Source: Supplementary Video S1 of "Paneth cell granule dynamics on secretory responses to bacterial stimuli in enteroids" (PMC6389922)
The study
The authors grow enteroids, closed three-dimensional cultures of small intestinal epithelium, from crypts of C57BL/6 mice. They film Paneth cells live while applying test substances either to the culture medium (outer, basolateral side) or, by microinjection, to the enclosed lumen (apical side), and measure the area occupied by granules.

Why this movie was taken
It is part of the basic test of the live imaging approach. Carbachol (CCh), a cholinergic agonist, was added to the culture medium at 10 µM, so it meets the basolateral side. Single-panel differential interference contrast (DIC) image from a confocal microscope at 37 °C; no fluorescent marker, so grey levels show optical contrast only. Paneth cells lie at the base of crypt-like structures that protrude from the enteroid, and contain granules about 1 µm across. Acquired at 15 frames per second; the printed clock (h:mm:ss) runs from 0:00:00 to 0:09:58. The exact moment of addition relative to the clock is not stated for this movie. Scale bar 10 µm.

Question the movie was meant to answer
What happens, if anything, to Paneth cells and their granules after carbachol is added to the medium, where and when?

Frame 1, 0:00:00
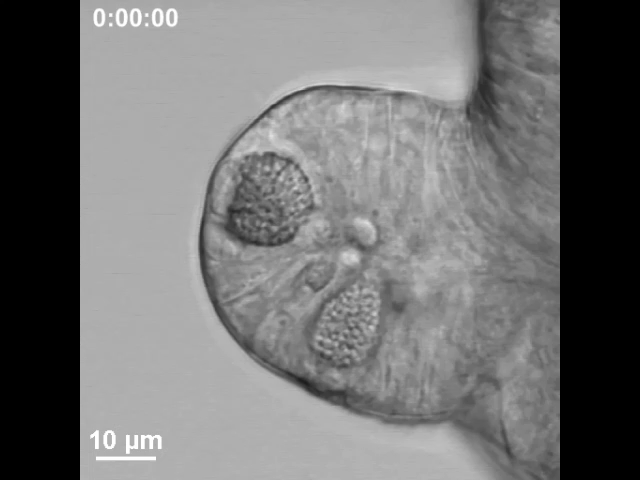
This is the blind end of a crypt-like bud, a single layer of epithelium closed around a narrow lumen. The cells' basal faces form the smooth outer contour and meet the medium, while their lateral borders converge on the centre, where the apical membranes and lumen should lie. Two refractile bodies sit there, possibly luminal material or previously released content, though a still frame cannot settle that.

At least two Paneth cells stand out among the mostly agranular neighbours, which probably include stem and progenitor cells. Each holds a compact store of granules about 1 µm across. The store near the bud tip spans roughly 15 µm; the other tapers toward the lumen, as expected for a polarized secretory cell. The difference in their contrast probably reflects focal depth rather than granule content.

Paneth granules are known to carry antimicrobial proteins such as α-defensins and lysozyme, released by exocytosis into the lumen. Carbachol reaching the basolateral side probably acts through muscarinic receptors, Gq and intracellular Ca²⁺, so the experiment asks whether a basal signal triggers apical release.

Both cells are now fully loaded and their granules individually distinct, with no sign of emptying. This serves as a baseline, although the frame cannot show whether carbachol is already present.

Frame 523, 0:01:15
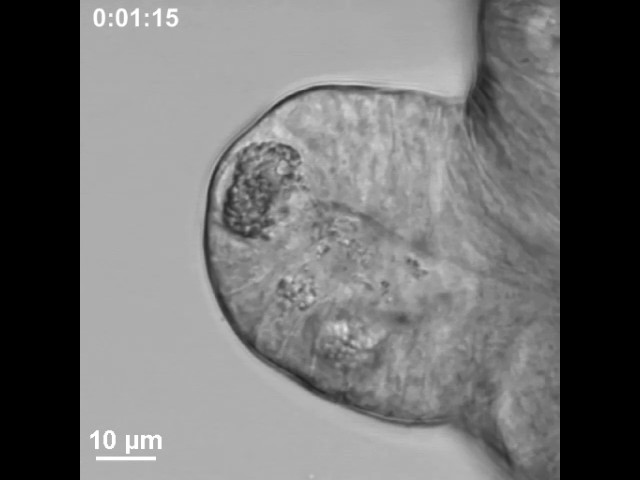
The Paneth cells are degranulating toward the lumen. The lower cell has begun to lose its luminal tip by 0:12, and by 0:25 the cell near the bud tip is also eroding on its luminal side. Both stores then recede basally, leaving granules packed farthest from the lumen. This apical-first order, with an intact basal contour, fits regulated exocytosis better than cell rupture; a focus shift may add to the lower cell's blurring. Clear, rounded profiles at the retreating edge are probably swelling or fusing granules, perhaps in compound exocytosis.

Particulate material collects in the lumen from about 0:37, and a wider luminal space with a distinct border is visible by 1:15. Released content probably fills it, helped by carbachol-driven chloride and fluid secretion. The earlier refractile bodies fade, either dispersing or leaving focus.

A smaller inclusion between the two stores now resolves into granules, so a third Paneth cell is probably present. Carbachol has probably already acted, presumably through Ca²⁺, which DIC cannot show.

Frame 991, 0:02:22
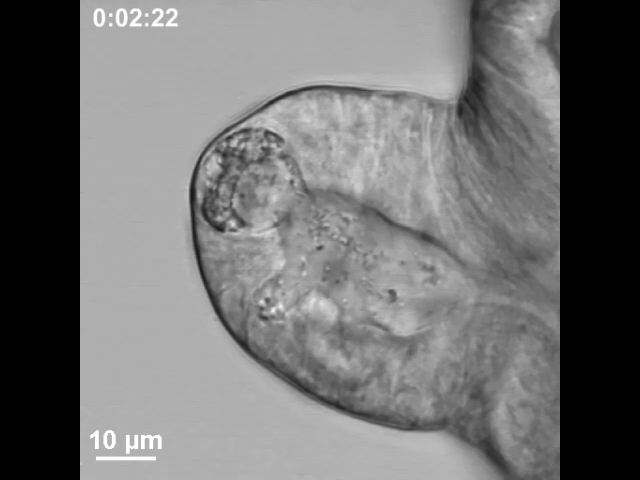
The Paneth cells keep emptying, and the middle cell now visibly breaks up toward the lumen. Its compact cluster loosens from about 1:19, and by 1:41 separate round bodies close to single-granule size lie between its luminal side and the open cavity. These are probably granules or their undissolved cores leaving apically, although no membrane fusion is resolved. A reduced, refractile cluster remains, confirming a third Paneth cell.

In the cell near the bud tip, the luminal side of the granule store clears until about 2:00, leaving a rounded, smooth-edged, granule-poor domain about 10 µm across. The remaining granules form a crescent against the basal and lateral cortex, a little over half the starting area. The domain is probably a swollen compartment formed as granules fuse with the apical membrane and one another; granule-free cytoplasm is possible. A few clear profiles appear among the basal granules too.

The lower cell no longer shows a distinct store, through release, defocus or both.

The lumen widens substantially at mid-bud, from about 15 to 22 µm, while its particles hardly move. Fluid therefore probably accumulates faster than it drains. The basal contour stays intact. The tip advances about 2 µm, but the enteroid body shifts similarly, so this is mostly not bud growth.

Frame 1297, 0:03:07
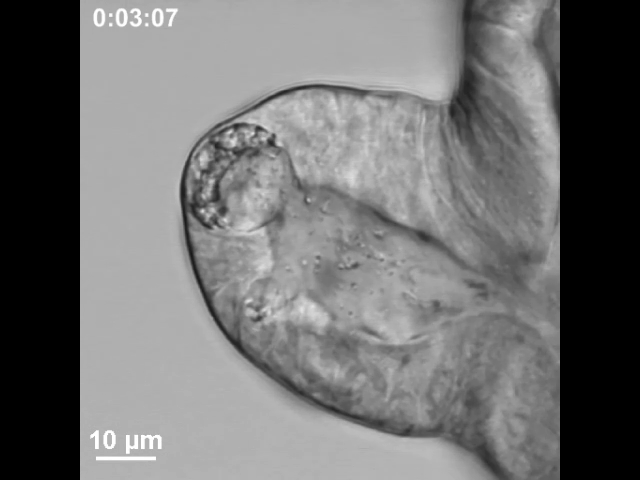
The Paneth cell near the bud tip has slowed its emptying, while the lumen continues to fill. Its crescent of granules keeps nearly the same extent, but more clear, rounded profiles sit among them, so swelling or fusion probably continues within the remaining store. The granule-poor domain stays about 10 µm across. Small specks change position over it, which fits a fluid-filled compartment holding secreted material better than a nucleus, though specks above or below it could look the same. The middle cell keeps its small granule cluster, so release remains incomplete there too.

In the lumen, particles clustered near the tip cell's luminal side spread out and shift toward the bud neck, leaving the tip end clearer. The lumen widens, and the basal contour opposite moves outward by about 1 µm. Continued fluid secretion probably distends the bud and carries the particles along, although particles could also drift out of focus. The unbroken epithelial contour still argues against lysis. The tip's advance again mostly follows movement of the enteroid body.

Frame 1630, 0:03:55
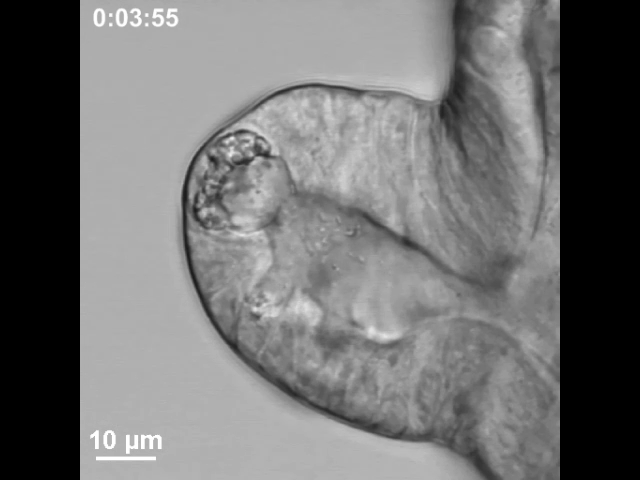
The bud begins to drain into the main enteroid lumen. Particle clumps pass through the bud neck between about 3:08 and 3:30, and particles behind them keep streaming neckward, the fastest at roughly 50–60 µm per minute around 3:30–3:45. From about 3:33 the basal contour over the tip Paneth cell, which had been bulging outward, recoils by about 1.5 µm within some 15 s, and the nearby luminal wall sinks inward while the lower contour stays put. Fluid secreted into a narrow-necked bud had probably raised pressure that is now relieved through the neck, although neither pressure nor any widening of the neck is measured here. New particles replace those leaving near the tip cell, so release continues.

The tip cell keeps its crescent until about 3:39, then the crescent thins and breaks into two clusters, with clear, rounded profiles replacing many compact granules. A second, slower phase of swelling and fusion among basal granules would explain this, though tissue recoil or a small focus change may contribute. The granule-poor domain stays about 10 µm wide. The middle cell's cluster fades further, but some granules remain.

The bud shortens by roughly 2 µm as the enteroid body moves toward an almost stationary tip, its epithelium unbroken.

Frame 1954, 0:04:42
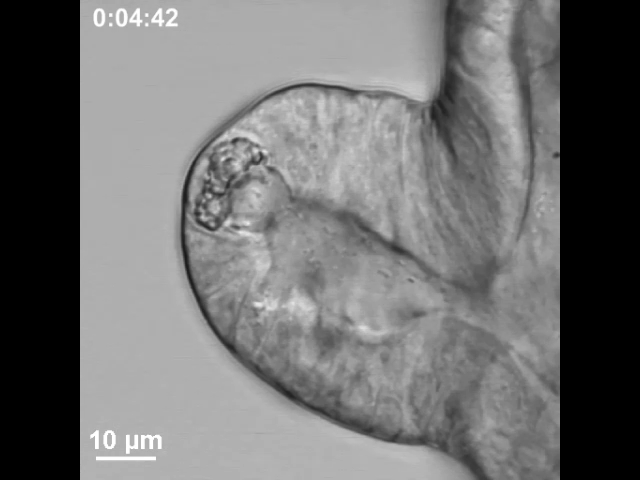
The Paneth cell near the bud tip is now reworking its remaining granules more than losing them. Both clusters persist, but from about 4:19 each becomes a compact ring of granules around clear, rounded profiles several micrometres across, larger than single granules. Neighbouring granules have probably fused and hydrated into shared compartments, as in compound exocytosis, though overlapping swollen granules could look similar. The upper cluster pulls about 1 µm further from the basal contour while the granule-poor domain shrinks slightly. That domain may be draining into the lumen, although no opening is visible and a focus change could contribute.

The middle cell keeps only a small refractile patch without distinct granules, so it has nearly emptied or left focus.

Luminal particles still travel neckward, the faster ones at about 20 µm per minute, slower than at the peak, and become sparse. The bud lumen narrows as they leave, while the main enteroid lumen comes into view beyond the neck, bounded by a wall that thins slightly. Fluid is probably passing from bud to body, although the body may also secrete its own. The body's outer face advances another 1.5 µm or so toward the stationary tip, shortening the bud. Its unbroken epithelium still argues against lysis.

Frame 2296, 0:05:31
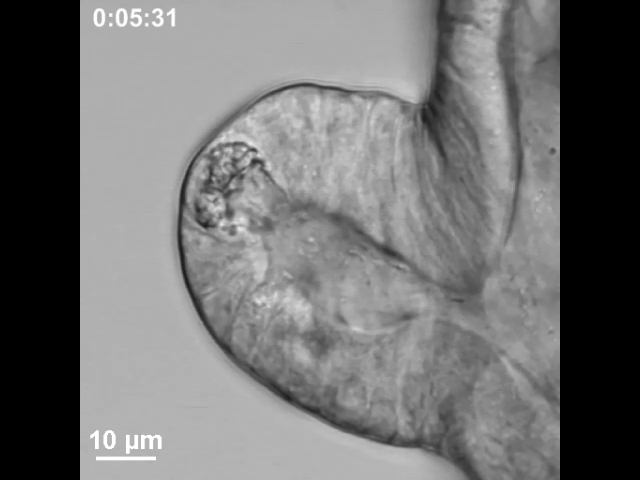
The Paneth cell near the bud tip continues to remodel its secretory store, and its large granule-poor domain is probably emptying into the lumen. That domain keeps its rounded, bulging luminal edge until about 4:50. By 5:06 its side has straightened, and by 5:31 it is a tapered, streaky region that merges with the lumen without a clear boundary. Specks appear inside it around 5:15, while luminal particles become more numerous nearby and along the adjacent wall. A fused compartment opening and collapsing at the apical membrane would explain this, strengthening the earlier drainage idea, but no pore is visible and a focus shift could contribute.

Among the basal granules, the upper ring becomes a fine mesh of thin-walled clear profiles, while the lower ring persists. Swelling and fusion therefore probably continue, and release remains incomplete.

The enteroid body moves another 2 µm or so tipward and the tip advances less than 1 µm, so the bud keeps shortening. Its basal contour remains intact.

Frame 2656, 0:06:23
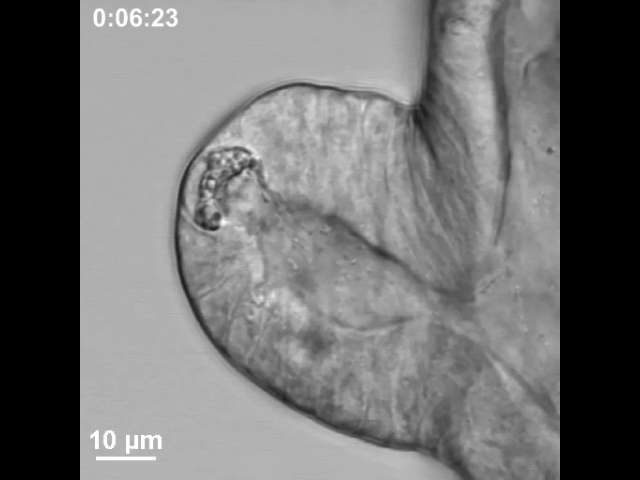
The Paneth cell near the bud tip is consolidating what remains of its store, while the space it emptied increasingly behaves as part of the lumen. The fine mesh narrows by about 5:58 into a curved band of distinct, clear, rounded profiles, and the lower ring condenses into a small, dense cluster by 6:23. Some compartments have probably discharged and the survivors drawn together, though a focus change could alter their apparent density. The band retreats about 1 µm from the upper basal contour, leaving a smooth, granule-free rim that is probably basal cytoplasm, perhaps with the nucleus.

The former granule-poor domain is now a pocket cupped by the band. Specks appear within it around 5:58–6:06, then become sparse, while particles disperse through the neighbouring lumen. This favours a fluid connection, but still shows no pore.

Small refractile bodies sharpen by 6:23 where the middle cell's cluster lay, at its luminal edge. They are probably its last granules or trapped secretion, so that cell may not be fully empty. Particles collect on the body side of the neck, consistent with bud content reaching the main lumen. The body's wall there thins to about 14 µm as its outer face advances, which fits distension of the main lumen. The bud shortens by another 1 µm or so, its epithelium intact.

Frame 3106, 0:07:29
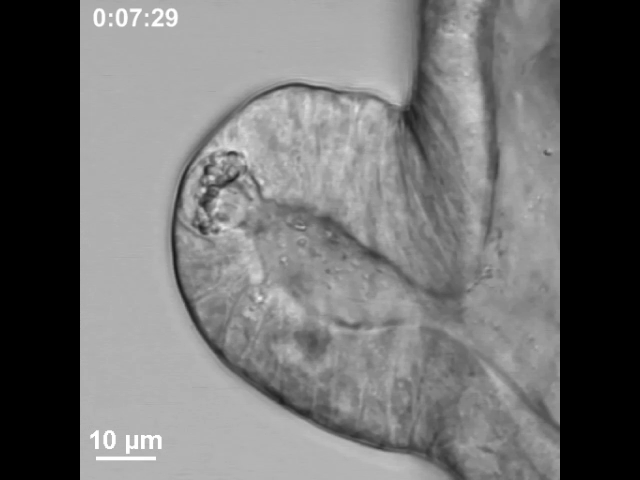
The Paneth cell near the bud tip is still discharging its reserve, now including the dense lower cluster. That cluster stays compact until about 6:45, breaks into separate granules by 6:56, and by 7:18–7:29 borders a clear, rounded profile about 4–5 µm across on its luminal side. Granules there have probably swollen and fused, repeating on a smaller scale the earlier basal spread of compound exocytosis, although a focus change could unmask such a profile. The upper band loses its bead-like order and draws in from its neckward end by about 2 µm, looking crumpled, through loss of granules, tilt or a small focus change; release remains incomplete.

In the lumen, discrete rounded bodies, some 1–2 µm across, become clearer from about 6:34 and persist beside this cell's apical side. They are probably incompletely dispersed granule content, though their exit is not seen. Most luminal particles now creep rather than stream toward the neck, so outflow has probably fallen as secretion slows. The middle cell keeps its small refractile bodies, making brief drift into focus less likely.

The enteroid body advances another 2 µm or so, the tip less than 1 µm, with the epithelium unbroken.

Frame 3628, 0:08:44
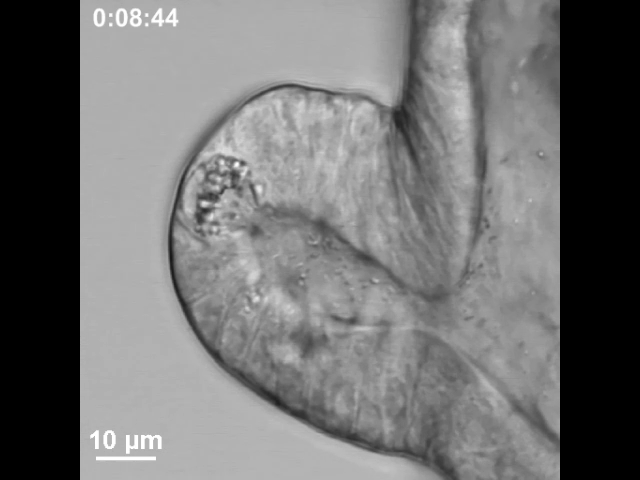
The Paneth cell near the bud tip has nearly stopped losing granules and is rearranging a residual store. The clear, rounded profile beside its lower cluster fades by about 8:06, leaving a streaky region open toward the lumen. A swollen compartment has probably discharged and collapsed, echoing the larger domain's earlier fate, though no opening is visible. From about 8:19 the crumpled band resolves into beads near single-granule size, and by 8:44 they form a C-shaped cluster joining the lower granules. Surviving granules have probably regrouped or come into focus; in this study's separate replenishment movie, refilling is followed over hours, so new granules are unlikely here.

The middle cell keeps its refractile bodies, which fits residual granules or trapped secretion. Rounded luminal bodies drift only about 3–4 µm neckward in this interval without dissolving, so outflow has nearly ceased and some released content probably disperses slowly. Particles also remain along the main-lumen side of the neck.

The enteroid body advances a little over 1 µm, the tip less than 1 µm, so the still-unbroken bud keeps shortening.

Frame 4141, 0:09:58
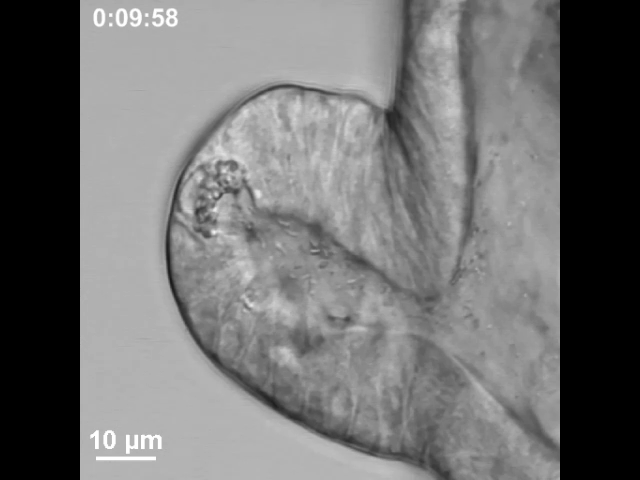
The Paneth cell near the bud tip ends the recording with a residual store. Its C-shaped cluster keeps its position through 9:33. By 9:58 it is a thinner arc of softer, rounded profiles, with fewer granules inside the cup and at its lower end. A little swelling or release probably continues, although the softer contrast could reflect a small focus change.

The middle cell's refractile bodies reduce to one prominent body around 9:09, which gives way by 9:58 to a faint, rounded outline; late swelling, dispersal or defocus could explain this. Luminal bodies persist near the opposite wall almost without moving, supporting slow dispersal of some content and an end to the neckward stream. The enteroid body advances about 1 µm, the tip about 0.5 µm, with the epithelium unbroken.

Overall, the tip cell's granule area fell by roughly 40% in the first two and a half minutes and by about 70% in all, always from the luminal side first. The bud lumen swelled until about 3:30, then drained through the neck and lost roughly half its cross-section. This fits carbachol-evoked apical exocytosis with fluid secretion that stops short of complete emptying, but without a marked addition time or control here, the movie alone cannot prove causation or measure latency.

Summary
Paneth cells at the blind end of the bud store granules on the luminal side of a closed epithelium. At 0:00:00, two cells are densely loaded and a third shows a small store. The lower cell recedes from its luminal tip by 0:12 and the tip cell by 0:25. The middle cell scatters granule-sized bodies toward the lumen at 1:19–1:41. By 2:22 the tip cell keeps about 60% of its granule area, as a basal crescent around a rounded, granule-poor domain, probably a swollen fused compartment.

The bud lumen opens, widening to more than 20 µm by about 3:30. Particles then stream through the neck into the main enteroid lumen, at up to 50–60 µm per minute, and from 3:33 the bulging tip recoils. The stream fades after about 7:00 as the bud lumen narrows to roughly half its cross-section.

In the tip cell, clear profiles replace many granules at 3:39–4:42, the large domain merges visually with the lumen at 4:50–5:31, and a thin arc, about 30% of the starting area, remains at 9:58. The epithelium stays unbroken, arguing against general lysis.

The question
The movie answers partly. The tip Paneth cell loses granules from the luminal side, fastest in the first two minutes, then more slowly, without emptying; 0:00:00, 2:22, 4:42 and 9:58 show this best. Bodies leaving the middle cell's luminal side and flow out of the bud support apical release, although no fusion is resolved. The lower cell's store disappears by 2:22, but defocus could contribute; the middle cell keeps a few refractile remnants. The caption places the recording after carbachol addition, so this fits a basolateral signal evoking apical exocytosis. In the study's buffer-injection movie, Paneth stores stay full for 3 minutes, which argues against imaging alone, but there is no vehicle added to the medium and the addition time is not given, so latency and strict causation remain open.

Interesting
The tip cell's granule-poor domain, about 10 µm across, could be a giant compartment formed by compound exocytosis. Confidence is moderate, because cytoplasm or lumen bulging into the cell could look similar. A fluid dye microinjected into the lumen, with a membrane label and fast z-stacks, would show whether and when it connects.

Basal granules outlast the luminal ones, perhaps because fusion spreads inward or a pool resists release. Light damage is another possibility: in related enteroids, high-dose fluorescence illumination suppressed carbachol-evoked secretion from about 3 minutes [PMC11567556]. Confidence is high for the residual store in this plane and low for the cause. Intermittent imaging, calcium imaging and a second carbachol dose could separate these.

The bud fills, then flushes its content toward the main lumen while the body wall thins and advances. Fluid secretion could drive both steps, and epithelial contraction could help the second. Confidence is high for the neckward flow and low for the driving force. Carbachol-evoked chloride secretion depends on the channel ANO1 in mouse colon [PMC6802608], so ANO1, CFTR or NKCC1 inhibitors, and separately blebbistatin, would test these.

